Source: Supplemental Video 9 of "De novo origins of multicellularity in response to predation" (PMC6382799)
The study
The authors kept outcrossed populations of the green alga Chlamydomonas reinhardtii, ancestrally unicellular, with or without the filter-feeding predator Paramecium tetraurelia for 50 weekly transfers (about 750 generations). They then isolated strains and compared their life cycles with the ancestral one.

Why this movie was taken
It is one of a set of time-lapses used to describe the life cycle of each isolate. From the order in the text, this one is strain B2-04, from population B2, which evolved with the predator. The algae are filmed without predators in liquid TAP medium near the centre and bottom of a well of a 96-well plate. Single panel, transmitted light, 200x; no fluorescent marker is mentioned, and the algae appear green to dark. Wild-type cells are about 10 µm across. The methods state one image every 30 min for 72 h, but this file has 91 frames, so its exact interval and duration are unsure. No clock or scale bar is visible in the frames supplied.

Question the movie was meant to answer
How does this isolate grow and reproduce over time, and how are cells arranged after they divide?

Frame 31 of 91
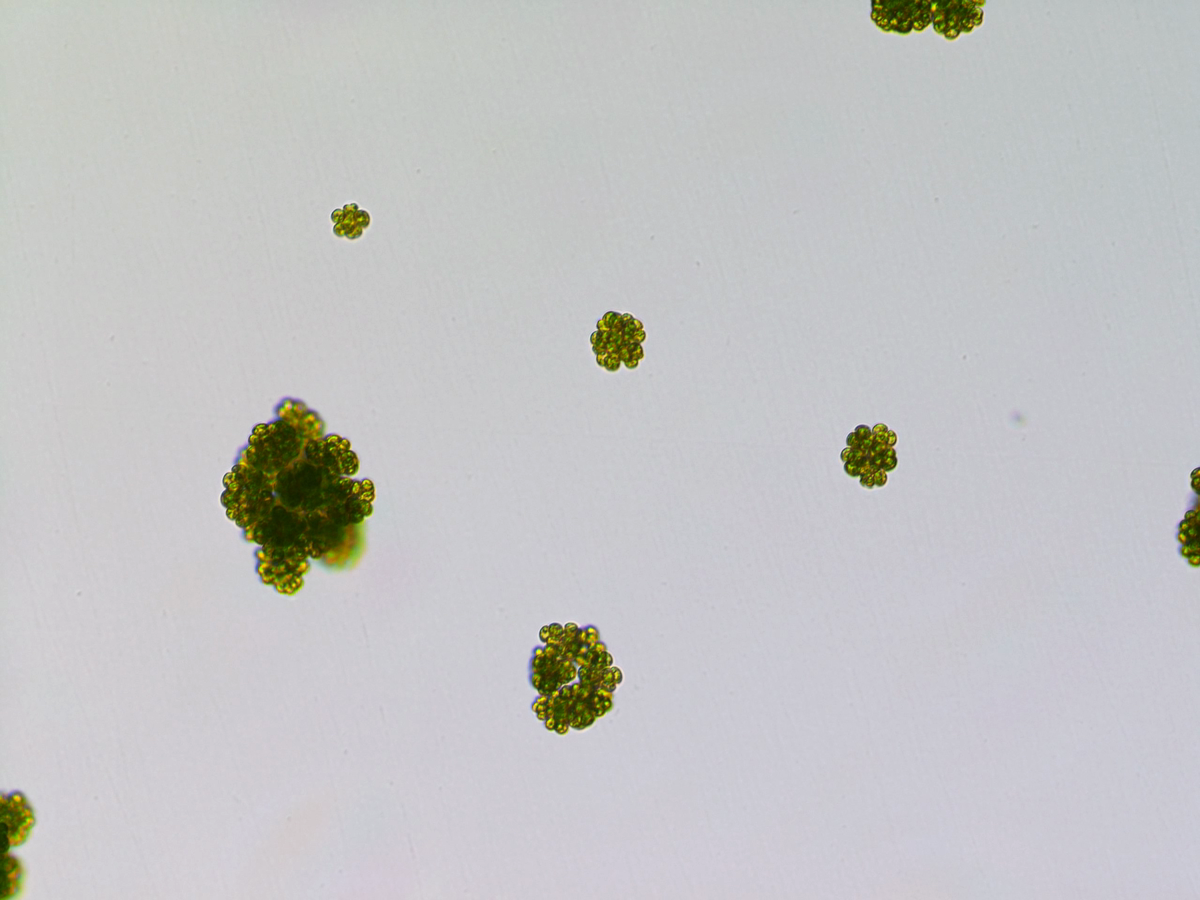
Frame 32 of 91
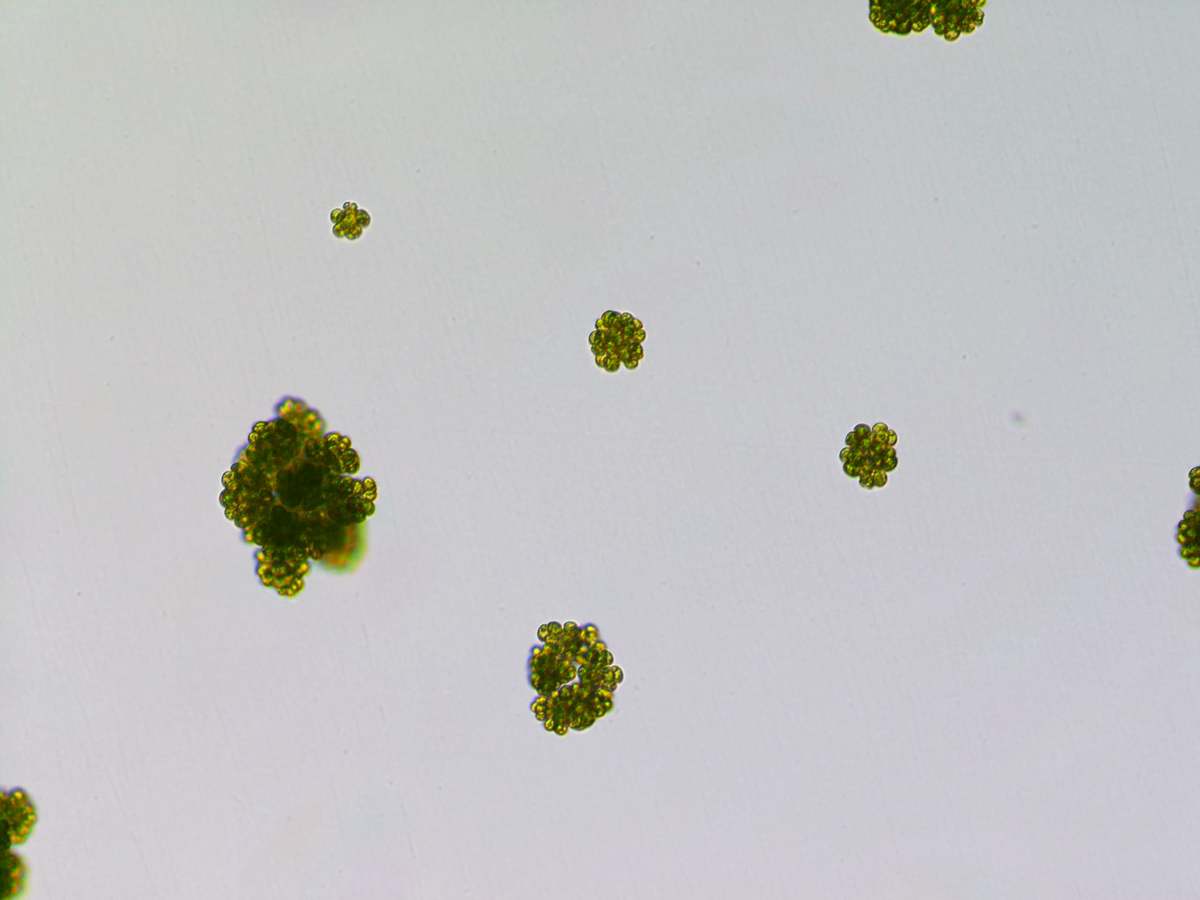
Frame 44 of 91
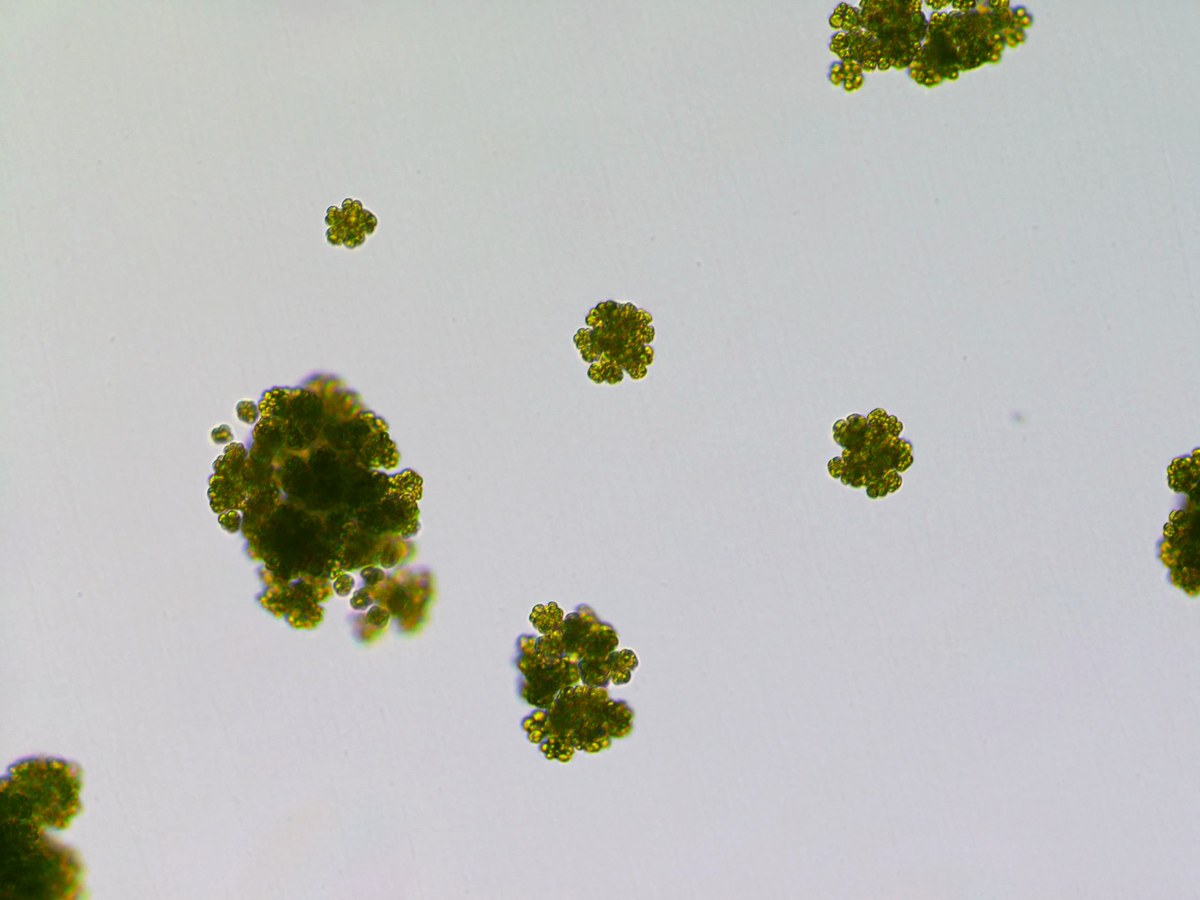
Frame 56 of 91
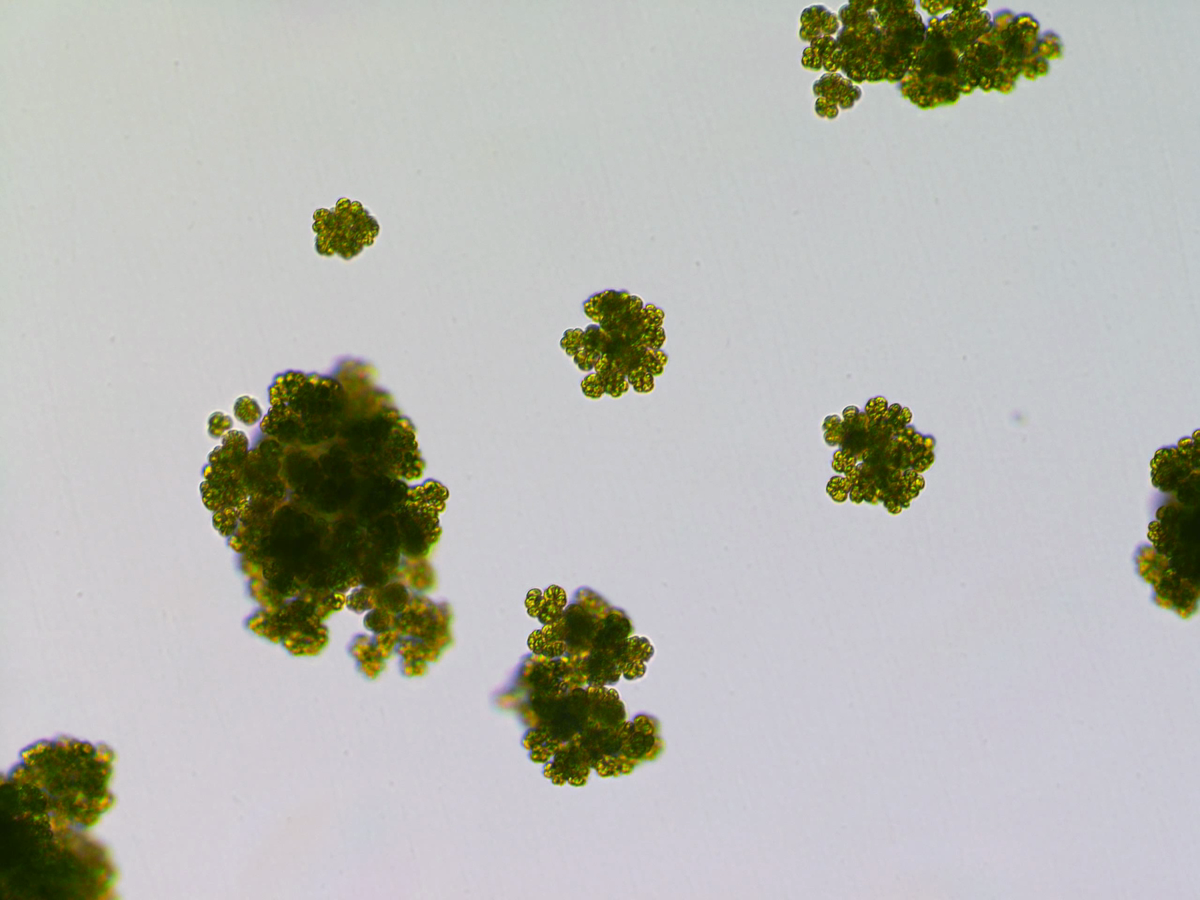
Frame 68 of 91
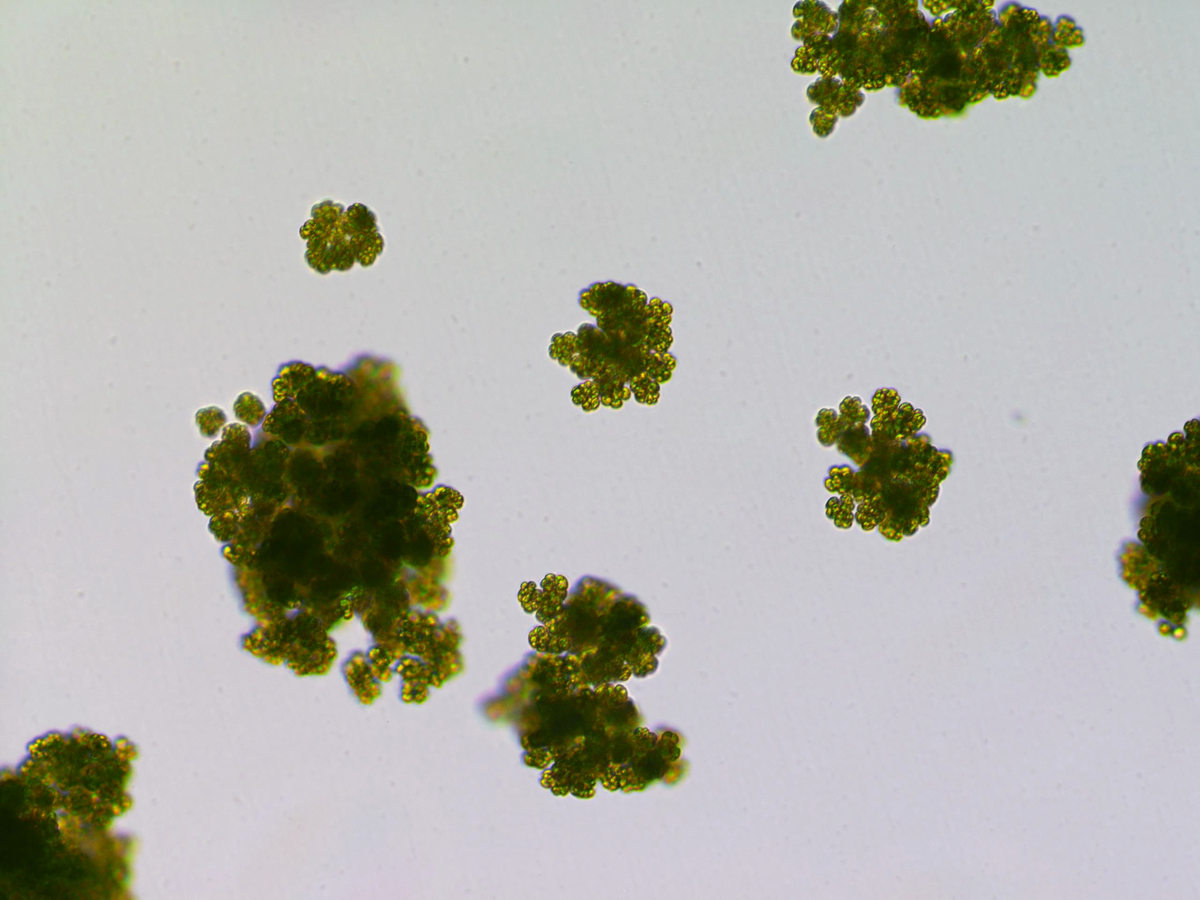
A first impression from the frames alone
Small bodies that appear beside the big cluster are already lobed, suggesting few-celled propagules rather than only single cells. Seen: small bodies appear between frames 35 and 37, with more by 41-44. Several are lobed when first in focus, and the outer body at one margin later divides in place at about 60-66. Inference: division products may be retained before the unit is shed, so the reproductive unit would be a small group. This would differ from the motile single-celled propagules described for other multicellular isolates of this experiment. Direct detachment was not seen, so settling from above remains possible.

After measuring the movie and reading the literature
Alga clusters shed small ready-made cell groups
The small bodies that appear beside one big algal cluster already look like groups of a few cells, which fits the multicelled-offspring life cycle the source paper reports and counts for this strain, although their detachment was not seen and two single cells also appear late in the movie.

The question is whether this predator-evolved alga sheds small cell groups instead of single cells. The limit comes first: no body was followed leaving the cluster, so release is inferred.

What is seen supports the first reader. Beside the blurred lobe of the big cluster the medium is empty to frame 35, and three bodies are in focus at frame 36. Between frames 36 and 41, on both sides of this cluster, 5 of 5 bodies with a clear outline were lobed or notched when first in focus. About five more overlap the cluster and cannot be scored. Other clusters stay equally sharp and nearly still over these frames, so a focus or stage jump is not the cause. The outer left body was about 20 px wide on arrival and 26 px at frame 50, and shows more, smaller units by frames 58-62, slightly earlier than claimed. It is the one body whose division was followed closely. Width proves little, since single cells in the unicellular control are 17-19 px. The right-side bodies shift and overlap, so they were not followed singly.

Arrival from elsewhere is unlikely. New isolated objects numbered two here, both within 9 px of existing material. The same detector found 960 in the unicellular control, 218 of them beyond 60 px. It misses bodies touching a cluster. Some bodies may still be tied to the parent.

Two results narrow the claim. At frames 76-77, beside another cluster, two smooth bodies look single-celled and become lobed only by about frames 84-91. Over the movie, 6 of 8 clear bodies were lobed on arrival. In Video 8, from a sister strain, multicelled subclusters separate, but one single cell also becomes a tetrad. In Video 7 a grainy unit leaves a cluster at about frames 44-52 and grows into a rosette. Videos 1 and 6 fill with scattered single cells.

All this is in the source paper. It places B2-04 in the life cycle with multicelled propagules, says none were motile in these strains, and plots 103 of them, densest at four cells and including single cells. It sizes propagules two hours after separation; lobes on arrival in five bodies suggest the delay did not create those groups, but do not check the published counts. An earlier paper on strains from the same populations reports a few motile single-celled propagules, and settling-selected strains release motile single cells. The finding is real, ordinary and already published.

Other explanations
1. Settling from elsewhere in the well: predicts landings in open medium; 0 seen beyond 60 px. About 0.05. Falling from the parent's own raised lobe is not excluded and would still be shedding. 2. Free as single cells, dividing between frames: one body goes from 2 to 3-4 visible lobes at frames 36-37, so fast division is possible, but turning is simpler, and the two seen single cells took about 8-15 frames to become lobed. About 0.05 for the frame 36-41 bodies; it is what happened to the 2 late bodies. 3. Still-attached outgrowths coming into focus: cannot be excluded for bodies touching the lobe or margin. Three bodies stand clear in this plane, (345,585), (219,434) and (376,616), but could be linked by invisible wall. About 0.15; overlaps with the main reading, since the paper notes slow separation. 4. Optical lobing inside one cell: unlikely where the outline itself is indented. About 0.03. 5. Focus or stage jump: tested and not found. About 0.01.

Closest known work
PMC6382799 (the source, opened): same strain and conclusion, with 103 counted propagules; the only thing left over is that a few bodies were already lobed in the first frame they were seen, before the paper's two-hour scoring delay. PMC5790280 (opened at passages): strains from the same B2 and B5 populations; reports a small number of motile single-celled propagules released at a burst size of 16 cells, which differs from the source's statement of no motile propagules in B2-11, B2-03 and B2-04. PMC6124120 (opened at passages): settling-selected C. reinhardtii releasing motile single cells; a contrast case from a different experiment. PMC8270964 (opened at passages): rotifer-selected cell groups; no propagule count in the passages read.

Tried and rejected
Threshold segmentation of bodies touching the cluster failed; a long script returned nothing. Diameter as a test of cell number was rejected, as single cells and young tetrads overlap. Following each right-side body was rejected because they move and overlap. "Only few-celled units" was rejected by 2 single cells. A focus or stage jump was tested and rejected. Novelty of the contrast with single-celled propagules was rejected after reading the source. Detachment needs z-stacks at short intervals and cannot be tested here.

